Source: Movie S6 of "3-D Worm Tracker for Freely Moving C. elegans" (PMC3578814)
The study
The authors build a tracker with two synchronised cameras at right angles and use it to reconstruct the position and posture of single C. elegans inside a block of clear gel rather than on a flat agar plate.

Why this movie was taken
It is an example of the posture reconstruction over a longer recording. The worm is a wild-type (N2) young adult hermaphrodite that burrowed into 2.5% gelatin in a small cuvette. Transmitted-light images were recorded at 13 frames/s. In each pair of views the worm outline was thinned to a midline, the two midlines were merged into a 3-D midline, and a body volume was drawn around it, with widths measured on a separate plate-crawling worm. The yellow surface is therefore a computer rendering, not a stain; small surface bumps may come from the reconstruction. Frames in which body parts overlapped in a camera view were removed by hand, so time may jump. The caption says the worm was tracked for a minute; no clock, scale bar, axes or head mark is visible in the first and last frames.

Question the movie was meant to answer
Can the worm's posture and movement be followed in 3-D over about a minute with this method?

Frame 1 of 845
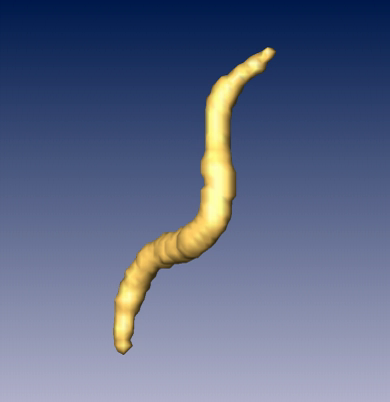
The animal is a young adult C. elegans hermaphrodite, a millimetre-scale worm that moves by passing bends along its body. Other work shows how: body-wall muscles run lengthwise in four quadrants beneath a flexible cuticle and pull against internal pressure, which acts as a skeleton. Cholinergic motor neurons contract muscle on one side while GABAergic neurons relax the opposite side, and stretch feedback helps pass each bend to the next segment. On agar the worm lies on its side, so its dorsoventral bends stay in the plate's plane. Gelatin supports it all round, and the head, whose muscles are more finely innervated, can also bend sideways. The experiment asks whether posture and movement can be followed when the worm is free to use all three dimensions.

Here the worm holds about three alternating bends, one near each end and one at midbody, as expected if opposite muscle sides are active at successive positions. The curves are open, with no coil or sharp turn, consistent with ordinary undulation, but one still cannot show which way the wave travels, and one view cannot give bending in depth. The blunter lower end is possibly the head, the finer upper end the tail. Because width is imposed by the model, the midbody steps do not show muscle contraction.

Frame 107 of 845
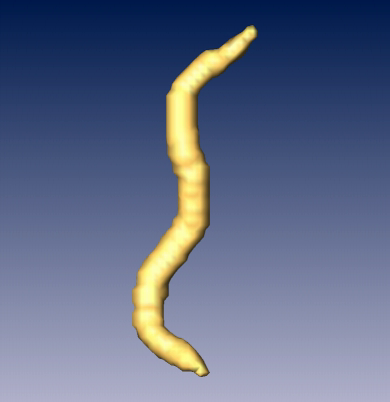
The worm undulates steadily, and its wave now has a direction: alternating bends pass from the lower end toward the upper end. The deep bend that lay just below midbody in the opening posture climbs the upper body and runs off the upper tip within about 1.5 s, while opposite bends form near the lower end and follow. About five cycles pass in 8 s at the recording rate, longer if frames were removed, at roughly 2 s each at first and 1.5 s later. By now the newest bend at the lower end has deepened into a hook.

Each shift probably reflects neighbouring muscle segments contracting and relaxing in turn. In other work, forward crawling uses B-type motor neurons and head-to-tail waves, while backing uses A-type neurons and reverses the wave. An upward wave therefore puts the head at the lower end if the worm is crawling forward, as I first guessed; sustained backing would fit the opposite polarity.

The visible midline shortens by about a seventh in the first second, then ends longer than it began at almost unchanged width. The worm was probably tilted or bending in depth and has turned back toward the viewing plane. Stretches tilted into depth climb the body too, as part of the same wave.

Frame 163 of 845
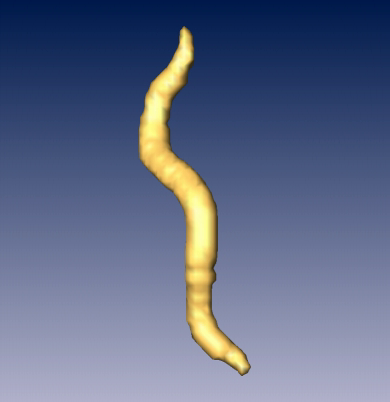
The worm keeps undulating, and its bends continue to travel from the lower end to the finer upper end. The lower hook moves up through midbody, while opposite bends form behind it and follow. Nearly two cycles pass in about 4 s at the recording rate, but not evenly: the hook opens and climbs for half a second, the wave then nearly stalls for about a second, and it resumes at close to 2 s per cycle.

During that near-stall the whole body briefly looks flatter and bent again within a few tenths of a second. That is too abrupt to read as muscles relaxing everywhere and contracting again; a reconstruction error or removed frames are likelier. The posture held between these frames is similar, so the worm may simply have paused.

The wave keeps the direction seen before, so if the worm is crawling forward, the lower end is the head; a tail-to-head backing wave would fit the opposite polarity.

The body holds nearly two waves, a short wavelength. In other work, worms shorten and slow the wave as surroundings become more resistive, and short-range stretch feedback onto motor neurons is thought to set the bends (PMC4277086); stiff gelatin probably acts similarly here.

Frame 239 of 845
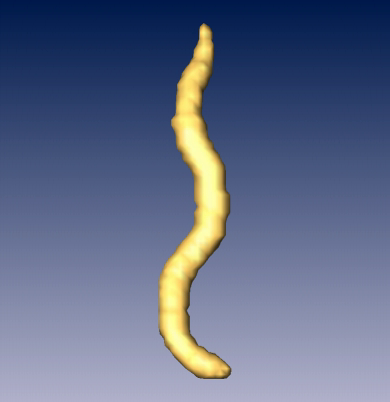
The worm's regular undulation flattens in this view until the body looks almost straight, and then builds up again, over about 6 s at the recording rate. The bends do not stop first: for nearly 2 s they keep climbing from the lower end at about 1.7 s per cycle while growing shallower. The body also looks about a tenth shorter along its midline when flattest, and stretches tilted into depth keep moving up it. The worm has therefore probably rolled its bending plane largely into depth; a brief drop in muscle drive could contribute.

Sideways bends then return at the lower end and move up toward midbody and beyond, with opposite bends following. Partway through the recovery a well-formed wave flattens between neighbouring frames and has to regrow, a jump better explained by removed frames or a reconstruction error than by muscle. After it, about one and a half cycles climb in 2.3 s. That fits a wave starting at the lower end and relayed by neighbouring muscle segments, so it modestly supports the head being there and the worm crawling forward.

By now the worm again carries nearly two waves, with a deep curve at the lower end.

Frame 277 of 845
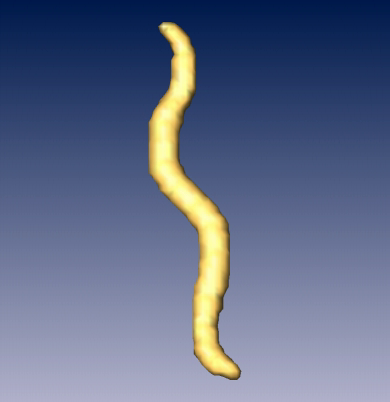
The worm undulates continuously, sending bends from the lower end toward the upper end. A left-facing bend near the lower end climbs through midbody to the upper quarter while an opposite bend follows. Nearly two cycles pass in about 3 s at the recording rate, roughly 1.7 s each if no frames were removed, close to the pace at which the wave had rebuilt. In the last half second the bends advance slightly less quickly, but still by about a fifth of a wave.

New bends keep appearing near the lower end, suggesting that rhythmic motor drive begins there and successive muscle segments follow in turn. A wave passing rearward would push against the gel and drive the worm forward, so the lower end is probably the head, though backing with opposite polarity would look the same. Without visible landmarks in the gel, the worm's actual progress cannot be judged. It still holds about two waves along its body, and its bends are deep and evenly lit along their length, as expected when most of the bending lies in the viewing plane.

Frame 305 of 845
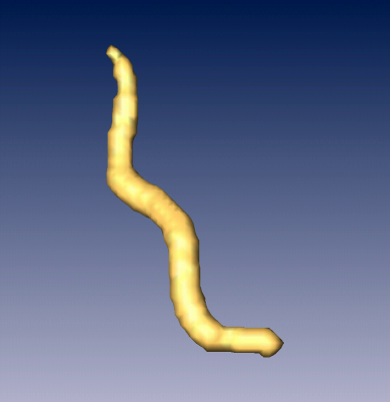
The worm completes slightly more than one undulation while its bends again travel from the lower end to the upper end. The bend just behind the lower tip climbs beyond midbody, the opposite bend ahead of it reaches the thin upper end, and a new bend replaces it below. The cycle is near 1.8 s at the recording rate, close to the earlier 1.7 s. This steady upward wave fits forward crawling with the head at the bottom.

Over the last half second the midbody bends climb on at the same pace, about a quarter of a wave, while the lower end swings outward until it lies almost at a right angle to the body behind it. Because the rest of the wave does not wait, the deep bend comes from the front alone: stronger or longer contraction on one side of the presumed head and neck probably produces it, whether as a wide exploratory sweep or the start of a turn. The long axis has also tilted by nearly 20 degrees in this view, so the worm may be changing heading, though rotation in depth could contribute.

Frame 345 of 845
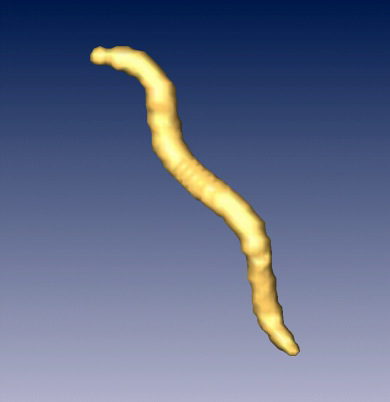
The worm keeps undulating, at first a little slowly and then faster, and the deep bend at its presumed head becomes an ordinary body wave rather than a lasting turn. That hook opens within about half a second, climbs through midbody and runs off toward the upper end in roughly 2.5 s at the recording rate. Opposite bends form behind it near the lower end and follow. The first cycle takes about 2 s and the next about 1.4 s, unless removed frames exaggerate the change, so nearly two cycles pass in 3 s.

Each muscle segment probably passes its curvature to the next through stretch feedback on motor neurons, so even a wide head swing is carried backward. The large swing belongs to the slower cycle, as expected if the head took longer over it and the body followed. The long axis tilts only slightly further, making a large change of heading less likely.

By now the bends in the lower half are shallower, from a weaker head swing or a bending plane rotated into depth. The lower tip also looks tapered and the upper one blunt, so my earlier head guess from tip shape was unreliable; it rests on upward waves and assumed forward crawling.

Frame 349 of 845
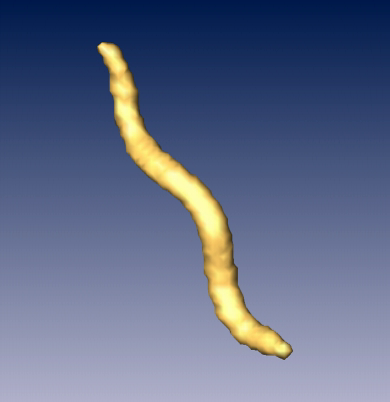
The worm keeps undulating, with curvature still passing from the presumed head at the lower end toward the upper end. Over about 0.3 s at the recording rate, longer if frames were removed, the midbody bends climb about a tenth of the body length. The hook at the upper end straightens as its bend runs off the tip. That advance is about a quarter of a wave, close to the pace expected for the 1.4 s cycle just before.

Behind the lower tip, a new left-facing bend deepens and moves up as the tip swings the other way. Muscles on one side of the presumed neck are probably contracting while the opposite side relaxes, starting the next half-wave. This quick recovery suggests that the shallow bends I noted last were mostly a passing phase of the cycle, not a lasting weakening.

Both tips switch between blunt and tapered within these few frames, too fast for anatomy, confirming that the modelled tip shape in a single frame cannot identify the head.

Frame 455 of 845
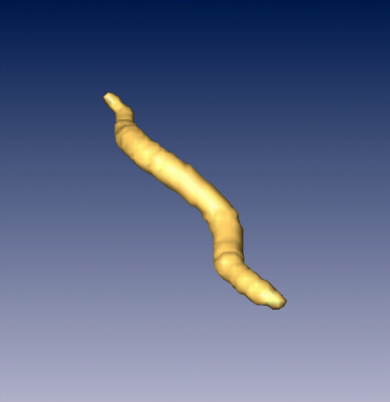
The worm probably rolls about its long axis, turning its bending plane into depth, and then pauses before undulating again. For nearly 4 s at the recording rate, bends keep climbing from the lower end at about 1.6 s per cycle while they flatten. By about 4.5 s the body looks nearly straight, and its visible midline has begun to shorten, finally by about a quarter. An adult cannot shrink that much, and tilt alone would not flatten sideways bends, so curvature probably lies out of view; the creased rings fit bends seen nearly edge-on.

Those rings then stay in place for about 1.5 s, one just behind the lower tip and one just above midbody, so the wave itself nearly stops while its posture in depth is held. In other work, activating the stop neuron RIS halts the motor rhythm while muscle tone keeps the posture (PMC6736843); a similar pause is possible here, as is gel resistance. The rings then climb again and sideways bends return from the lower end, about one cycle in 1.7 s.

The midline remains short at the end, so part of the posture still lies in depth. Swimming worms also reorient their bending plane, more slowly than they undulate (PMC6040744). For the earlier straightening I left reduced muscle drive open; this similar episode favours a roll.

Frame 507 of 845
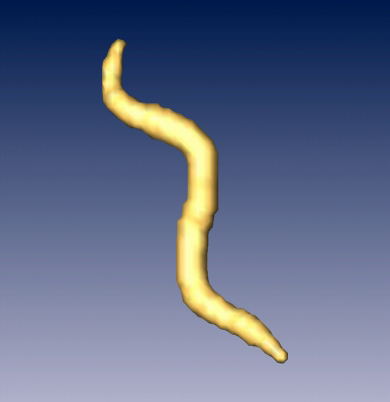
The worm brings its bending back into view and undulates steadily, passing alternating bends from the lower end toward the upper end. A right-bulging bend near the lower tip climbs through midbody and nearly reaches the upper tip in about 2.5 s at the recording rate, with opposite bends following at similar spacing. A little over two cycles pass in 4 s, about 1.8 s each unless frames were removed.

The visible midline lengthens by about 45 percent while body width barely changes, so a nearer viewpoint does not explain it. The worm has probably rolled and tilted back toward the viewing plane, supporting my reading that the previous shortening lay in depth. The creased rings disappear as it does so, as expected when bends turn to face the viewer.

Bends remain strong right to the upper tip, so each muscle segment apparently renews the curvature it receives instead of letting the wave fade. Repeated swings of the lower end fit a head starting each half-wave during forward crawling, though polarity remains unproven.

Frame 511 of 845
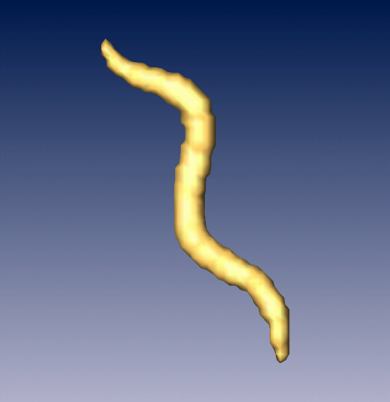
The worm keeps passing its bends from the lower end toward the upper end, and these closely spaced postures follow single bends directly. Both midbody bends climb by roughly a fifth of a wave, while the hook at the upper end opens as its curvature runs off the tip.

Behind the lower tip, a right-bulging bend forms as the tip swings from pointing outward to nearly straight down. This fits muscles on one side of the presumed neck contracting as the opposite side relaxes, starting the next half-wave.

The advance is about equal in the first and second halves of this 0.3 s, so the worm keeps a steady pace, near a 1.6 s cycle at the recording rate and slightly faster than my last estimate of 1.8 s; over so short a time the difference is small. The tips stay at nearly the same level in this view, so how far the wave pushes the worm through the gel remains unknown.

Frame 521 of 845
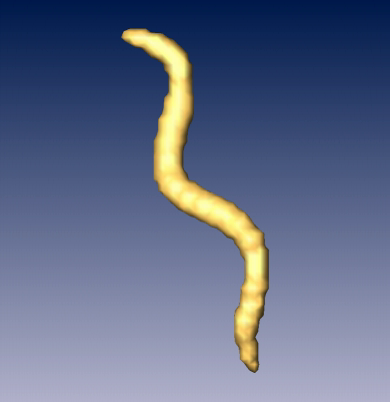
The worm continues its rearward wave from the presumed head, and over about 0.8 s at the recording rate the bends climb roughly a third of a wave toward the upper end. The midbody bend and those on either side move together at nearly constant spacing, as expected if each muscle segment hands its curvature to the next. The hook at the upper tip has run off, leaving the following opposite bend there.

The lower tip swings first to one side, then back to the other by the end, leaving a shallow left-bulging bend behind it. Neck muscles on opposite sides have probably exchanged activity, starting the next half-wave.

Most of the advance falls in the first half; the wave then slows without reversing. On average this implies a cycle near 2.5 s, so the worm's rhythm varies rather than holding at 2 s. Slower motor drive or gel resistance could explain it, though removed frames could exaggerate the earlier pace.

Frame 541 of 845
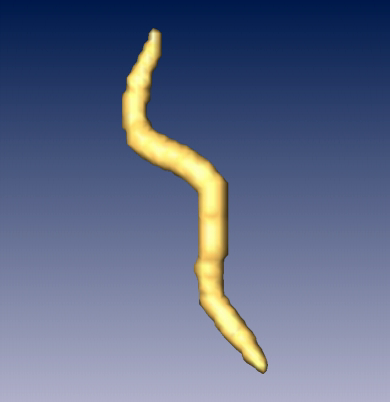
The worm slows its undulation sharply without reversing or relaxing. Over about 1.5 s at the recording rate, the two midbody bends climb only about a third of a wave toward the upper end, implying an average cycle near 4.5 s compared with my last estimate of 2.5 s. Most of that advance comes in the first half second or so, when the hook at the upper tip runs off. The wave then almost stops for another half second before moving on again in the last quarter second.

The presumed head swings to one side early and stays there, deepening the left-bulging bend behind it, but no opposite swing follows. Because head and body slow together, with bend spacing nearly unchanged, the whole rhythm has probably slowed, rather than transmission failing between segments. Weaker rhythmic drive or extra gel resistance could do this. The bends keep their depth, so muscles probably remain contracted: in other work, activating the neuron RIS stops the motor rhythm while sustained muscle tone holds the posture (PMC6736843). Stiff gel could also hold it.

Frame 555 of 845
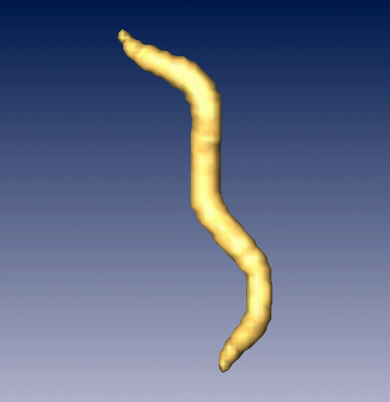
The worm resumes its undulation after the near-stall, and the swing that had been missing at the presumed head now arrives. In the first fraction of a second, the lower tip begins turning back while the midbody bends barely move. It then swings fully to the other side, forming a new right-bulging bend behind it as neck muscles on opposite sides probably exchange activity.

The bends ahead of it then climb together toward the upper end, about 0.4 of a wave in 1.1 s at the recording rate, and the uppermost one runs off the tip. This implies a cycle near 2.5 s, the pace before the slowdown, though progress is uneven and removed frames could exaggerate its fastest step.

The wave continues from where it paused, with similar spacing, so the muscles apparently held their pattern rather than starting afresh. The head moving first modestly favours a brief dip in rhythmic drive, but locally yielding gel remains possible.

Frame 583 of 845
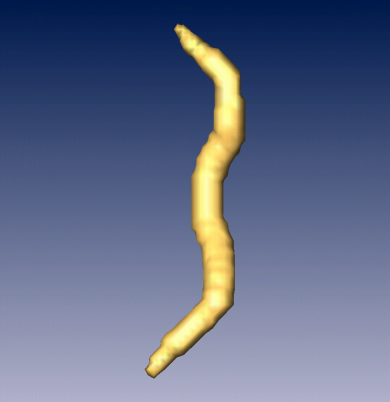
The worm completes almost one full undulation, its bends still climbing from the presumed head at the lower end to the upper tip. The right-bulging bend just behind the head travels through midbody into the upper quarter, and the opposite bend ahead of it runs off the tip. The starting posture nearly recurs after about 2.2 s at the recording rate, slightly faster than my last estimate of 2.5 s.

The pace is uneven. While the head is held to one side for roughly a second, the midbody bends slow to a crawl; when it swings back, they speed up again. This repeated coupling suggests that head and body share the rhythm, probably because neck muscles start each half-wave and segments behind relay it, though gel resistance could slow both together.

At this matching phase the long axis has tilted by about 20 degrees and the midbody bends are shallower. The worm may be veering to a new heading, helped by the wide final head swing, but a partial roll could also contribute.

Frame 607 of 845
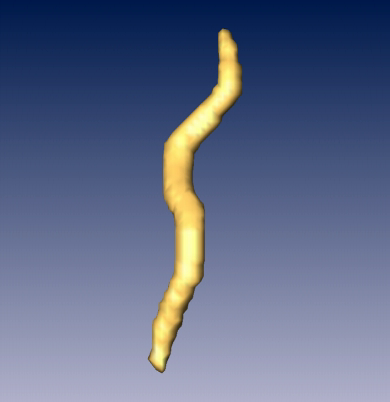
The worm completes slightly more than one undulation at a faster, steadier pace, carrying its wide head swing rearward as a body wave. The right-bulging bend behind the presumed head climbs through midbody almost to the upper tip in 1.8 s at the recording rate. That implies a cycle near 1.7 s, compared with my last estimate of 2.2 s. The head swings across and back without holding, and the body does not stall, which fits their shared rhythm.

The steeply slanted stretch behind the head keeps its angle as it moves up the body, so successive muscle segments probably reproduce the curvature they receive. The following bends, near the head, are shallower. A weaker head swing could explain that, but the visible midline also shortens by nearly a tenth, so some of the new bending may be going into depth. Deep and shallow bends coexist, so a uniform whole-body roll is not enough; the front may be turning its bending plane before the rest.

At matching phases the long axis tilts little further, so the possible veer I noted has not developed into a sustained turn in this view.

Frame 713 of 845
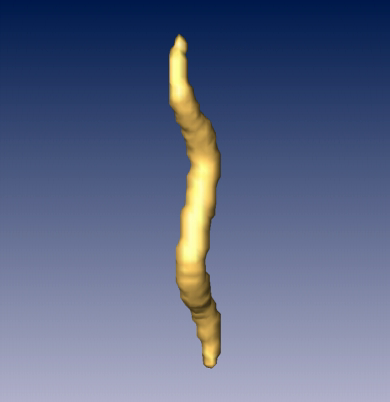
The worm probably rolls its bending plane into depth, so its undulation flattens almost to a straight line in this view, and then brings it partly back. Over about 4 s at the recording rate, the sideways bends grow shallower until only a slight curve remains near the lower end. Yet stretches tilted out of the viewing plane keep appearing at the lower end and climb to the upper tip without a break, so the wave continues out of sight. The visible midline stays about a tenth shorter than when the bends faced the viewer at about 39 s, at similar width; that is what a similar wave should look like edge-on. A complete loss of bending is therefore unlikely, though some fall in muscle drive could contribute.

The slight left-facing curve then widens into one broad arc, climbs through midbody and nearly reaches the upper tip in another 4 s, with opposite bends following. The rhythm slows meanwhile, from near 1.8 s per cycle to roughly 2.5–3.5 s when the sideways bends are weakest, with the head still starting each half-wave.

By now three alternating bends are back, still shallow, and tilted stretches stand out strongly between them, so much of the bending remains in depth. The long axis leans the other way, possibly a modest change of heading.

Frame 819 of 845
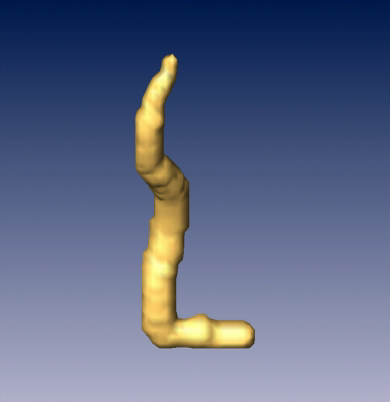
The worm passes about four more undulations from the presumed head toward the upper end, then swings its head into a deep bend while the wave behind nearly stops. Sideways bends stay shallow for the first 1.7 s at the recording rate; a deeper one then appears near the lower end and climbs, with others following. The cycle averages about 2 s, but two jumps of nearly half a wave within half a second suggest removed frames. The visible midline meanwhile shortens by about a fifth, and strongly tilted stretches climb the body with the bends, so the worm is tilted and bending in depth. At the end it looks about a tenth longer than at the start, but also wider by a similar amount, so a nearer viewpoint may explain much of that.

In the last 1.2 s the midbody bends advance by less than a fifth of a wave while the front reaches sideways, until about the lower quarter of the body lies almost at a right angle to the rest. Sustained one-sided contraction of neck and anterior body muscles probably drives this, either as a wide exploratory sweep or the start of a turn. In agarose gel, another worm paused and swept its head before reversing (PMC6040744); no reversal shows here. An earlier hook became an ordinary wave, so a new heading is unproven.

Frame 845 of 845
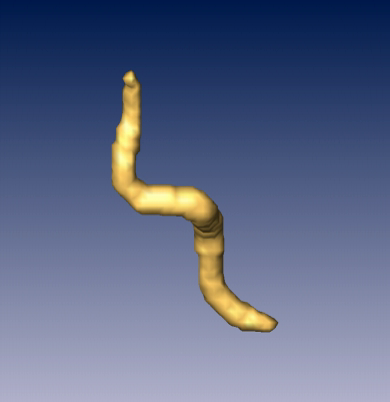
The worm relays its deep head bend rearward as a body wave, completing nearly one undulation in 2 s at the recording rate. The right-angle bend behind the presumed head climbs past midbody into the upper body, and the opposite bend above it runs off the upper tip. Meanwhile the head swings away from the hook, then back, forming a new, shallower left-bulging bend behind it. Neck muscles on opposite sides probably alternate activity to start each half-wave. The nearly transverse stretch keeps its angle as it moves through the body, so successive segments apparently reproduce the curvature they receive.

The wave that had nearly stopped moves on once the head begins its return swing, then keeps an even pace, near 2.3–2.6 s per cycle. This again suggests that head and body share the rhythm, though removed frames may hide part of the restart. The hook was therefore a large head swing, not a lasting fold. The long axis leans about 10–15 degrees further toward the hooked side, so a modest veer remains possible, as does rotation in depth. The rearward wave supports forward crawling, but without a visible head or gel landmark, polarity and progress remain unproven.

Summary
The worm moves by relaying alternating bends along its body. From other work, opposing body-wall muscles contract and relax under cholinergic and GABAergic motor neurons, and stretch feedback passes curvature on. Over about 65 s (845 frames at 13 frames/s, longer if frames were removed), bends travelled from the lower to the upper end throughout, with no sustained reversal. On plates, worms spontaneously switch between forward runs and reversals (PMC8570696); an unbroken upward wave best fits one long forward run with the head at the bottom. The lower end is also slightly wider on average than the upper end, which weakly agrees.

Roughly 33 cycles pass, about 2 s each, with nearly two waves on the body. The wave nearly stalled at about 9, 32, 41 and 62 s, each time resuming in the same direction from much the same posture. The body looked almost straight at about 15, 32 and 51 s, probably because it rolled its bending plane into depth: it looked shorter, and stretches tilted into depth marked bends that were climbing the body or, at 32 s, held in place. Deep head bends at about 23 and 63 s passed rearward as ordinary waves.

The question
Largely for posture, only partly for movement. The reconstruction keeps a complete, worm-like body through the whole recording, and posture can be followed through strong bends (frames 305, 507, 845), shallow waves (frame 583) and near-straight phases. Single bends can be tracked along the body, so movement of the wave is well captured. Depth also seems to carry real information, because surface tilt travels with the wave when sideways bends disappear. The movie does not show how accurate that depth is: there are no camera images to compare, and brief one-frame flattenings (frames 115 and 207) look like errors or cuts. With no axes, scale or gel landmark, speed and path through the gel cannot be read, and hand-removed frames make rhythm timing approximate and could hide coils or reversals. Head and forward direction remain inferred.

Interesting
1. The worm flattened in view at about 15, 32 and 51 s, intervals of 17–19 s or about nine undulations. This could mean slow, repeated rolling that turns the bending plane. Swimming worms also reorient this plane, about 8.5 times less often than they undulate (PMC6040744), though the two measures are not directly equivalent. Confidence is moderate for the rolls and low for regular repetition, with only three episodes. Computing bending plane and torsion from the 3-D midlines would test it; roller mutants offer a comparison.

2. The wave nearly stopped several times for about 0.5–1.5 s and resumed from a held posture. Motor drive may pause while muscles keep their tone, as when the neuron RIS is activated (PMC6736843), or stiff gel may trap the body. I am fairly sure of the pauses but not their cause. Calcium imaging of RIS, muscle and motor neurons, in gels of different stiffness, would separate these.

3. Large head bends kept their angle while travelling rearward, without a clear lasting turn. Curvature may be copied between segments, or the body may simply follow the channel cut by the head. Confidence is moderate. Tracking bends against beads in the gel, with and without proprioceptive mutations, would distinguish them.

